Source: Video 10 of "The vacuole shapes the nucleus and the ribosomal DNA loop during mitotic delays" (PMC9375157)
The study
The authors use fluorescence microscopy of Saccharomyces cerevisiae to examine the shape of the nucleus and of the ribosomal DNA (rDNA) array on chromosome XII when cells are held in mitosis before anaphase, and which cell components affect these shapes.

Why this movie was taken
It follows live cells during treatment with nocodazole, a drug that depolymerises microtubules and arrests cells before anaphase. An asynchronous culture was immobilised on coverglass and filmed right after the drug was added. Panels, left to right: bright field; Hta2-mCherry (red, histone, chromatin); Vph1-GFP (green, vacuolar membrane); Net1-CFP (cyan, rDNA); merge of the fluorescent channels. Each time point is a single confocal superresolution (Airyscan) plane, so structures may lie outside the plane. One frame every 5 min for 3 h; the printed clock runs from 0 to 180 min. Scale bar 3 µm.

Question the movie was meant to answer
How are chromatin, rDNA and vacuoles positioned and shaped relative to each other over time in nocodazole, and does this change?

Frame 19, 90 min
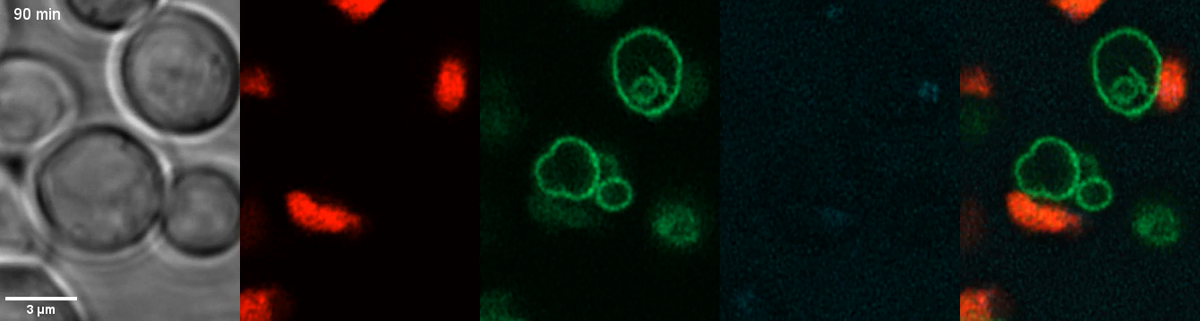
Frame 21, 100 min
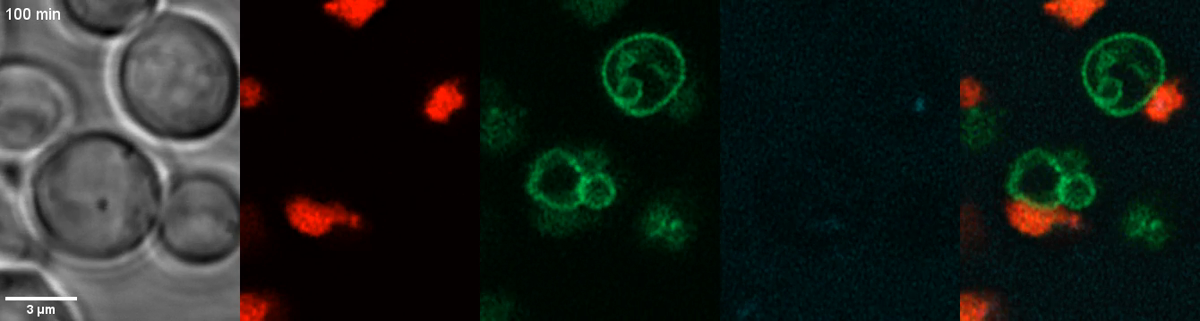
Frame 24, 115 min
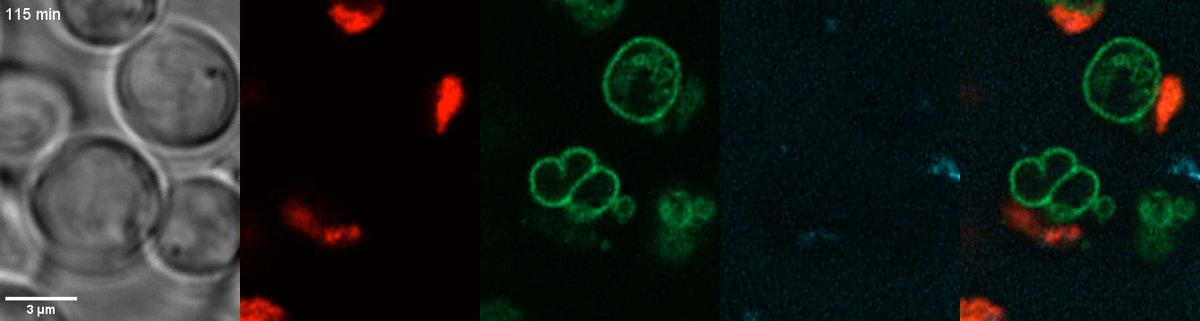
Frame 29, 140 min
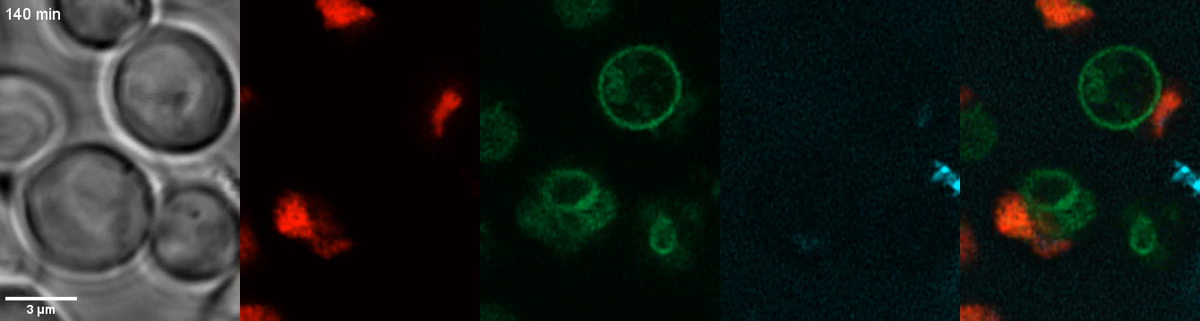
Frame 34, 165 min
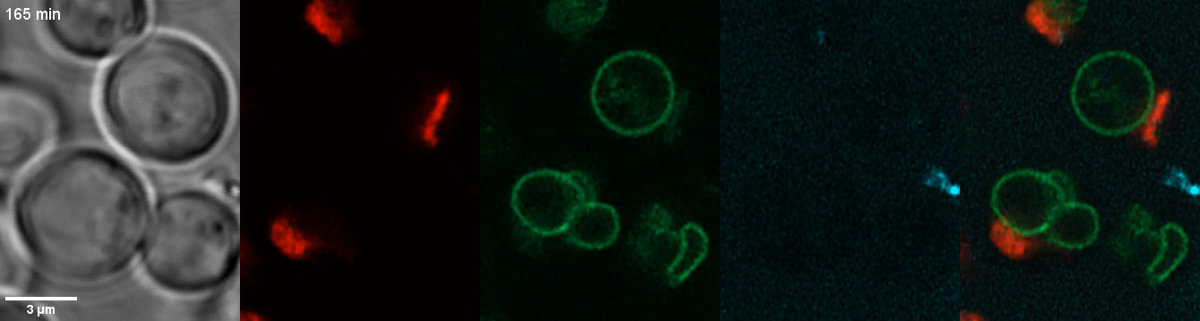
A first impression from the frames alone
The chromatin opens into a dim sheet with two openings of probably different origin at 135 min. Frames: at 135 min Hta2 spreads into a dim sheet with a dark area in its broad part and a separate, sharper loop about 1 µm across at the bud-facing end. At 130 min it was a dim basin with a brighter lower rim, and at 140 min it is a compact body with a dim arm. The broad part overlaps a blurred Vph1 lobe, while the small loop has no Vph1 outline inside and carries patchy Net1. Inference: the larger opening may be where the vacuole indents a cup-shaped nucleus, and the smaller one an rDNA or nucleolar loop. If so, one nucleus has a vacuole-made gap and a loop without vacuole in this plane. The view lasts one frame and the plane is shifting.

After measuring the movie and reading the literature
Two gaps in one nucleus beneath a vacuole
In one drug-arrested yeast cell, in one image, the DNA mass showed two dark gaps: one framed by the membrane of a vacuole pressing into the nucleus, the other a small ribosomal-DNA loop that the authors already describe for these frames.

The deciding test, a z-series through this nucleus with a vacuole marker, does not exist, and everything below rests on one nucleus in one frame.

In nocodazole the yeast nucleus elongates, and the part carrying ribosomal DNA often opens into a loop beside a vacuole. The first reader saw, at 135 min, chromatin spread as a dim sheet with two openings, and guessed different origins.

The openings are real. The larger is enclosed to 74% of its surrounding level and the smaller to 36%; elsewhere in the movie nothing exceeds 23% except a dip one frame earlier. That earlier dip contains strong Vph1, so I do not count it as the same loop. The neighbour's vacuole keeps its size, so the field did not simply go out of focus.

The larger dip is framed by a Vph1 ring about 0.65 µm in radius, with chromatin just outside it and no Net1. The same nucleus was seen edge-on, as a plate under the vacuole, in earlier frames. A vacuole's pole resting in a chromatin cup fits best; the cup is inferred.

The smaller dip has Net1 round it, about 4 SD above background, and no Vph1 ring. Mean green inside is no clearer than the green that accompanies chromatin elsewhere (excess 4.4, scatter 11.9), but it slopes from 47-56 on the vacuole side to 18-31 on the other. So the gap shows no vacuole outline in this plane. In depth it is untested, and several facts speak for a vacuole: Vph1 lies at this position five minutes later, a small vacuole appears beside a chromatin thread at 155 min, and the authors score almost no loops away from vacuoles (Fig 4F).

The authors saw the event. Their legend says loops appear at 130-140 min and that vacuoles sit on the space under them. Their z-series shows a vacuole resting on a loop, Figs 3 and S3 show that such spaces are not nuclear, and Fig 1 shows how view angle changes the shape. What I did not find is a vacuole dent in bulk chromatin described next to a separate rDNA loop. None of the five other movies opened has a vacuole marker, so repetition of that contrast is 0 of 5 and untestable.

Verdict: observation confirmed. The different signatures of the two openings are seen; their origins are inferred; 'without vacuole' holds for this plane only. This is a one-frame anatomical detail of an event that the paper already reports.

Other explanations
Contents of the small gap (a, b, c are alternatives): 
(a) A vacuole sits over or under it, outside the plane: about 65%. For: legend says vacuoles sit on the space under the loop in these frames; Fig 4F scores almost no loops away from vacuoles; green slopes up to 47-56 on the vacuole side; the same position holds Vph1 excess of 16.8 five minutes later; at 155 min a 0.6-µm vacuole lies between the chromatin mass and a thin Hta2 thread nearby. Against: no ring at 135 min and mean green not above the chromatin-matched level; the position shows no excess at 145 min (-6.1). 
(b) Intranuclear, nucleolus poor in histone: about 20%. For: residual Hta2 of 43. Against: Fig 3 and S3 show such spaces exclude nucleoplasm and are bounded by envelope, with the nucleolar marker Nop1 forming the loop itself. 
(c) Cytoplasm under an envelope ladle: about 15%. 
Other rivals to the whole picture: (d) grazing section of one convex mass with uneven chromatin, about 7%; against, depth 0.74 with a fitted Vph1 ring. (e) noise, saturation or compression, under 3%. (f) field-wide focus drift, disfavoured; local tilt of the cell is not excluded and is probably why the view lasts one frame.

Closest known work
PMC9375157 (source, opened): same frames called loops with vacuoles on them; Fig 4G-H same geometry; Fig 1B shows rDNA shapes with two openings (8-like). What is left: one nucleus in which one opening has a Vph1 ring and no Net1 and the other has Net1 and no Vph1 ring, in a single plane. PMC10298490 (review by the same group, opened by search words): toroidal nucleus, vacuole under the rDNA loop, envelope ladle; no two-opening case in the passages read. PMC12090705 (not opened, abstract only): rDNA-bearing envelope protrusions after Nem1 depletion.

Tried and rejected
Field-wide focus jump. Saturation. Random chromatin texture: no other hole over 0.23 except the frame-27 dip; the detector does find the V5 loop. My earlier reading of the frame-27 dip as an early view of the loop: dropped, since it holds Vph1. Comparing gap green only with empty cytoplasm: dropped, because green accompanies chromatin; the matched comparison gave no clear excess, but its reference is a nucleus that may itself lie near a vacuole, with wide scatter (11.9), so it cannot exclude a weak signal. First contour figure failed, redone. V9 hits not used. Five of the ten allowed searches were run; none returned a two-opening nucleus.

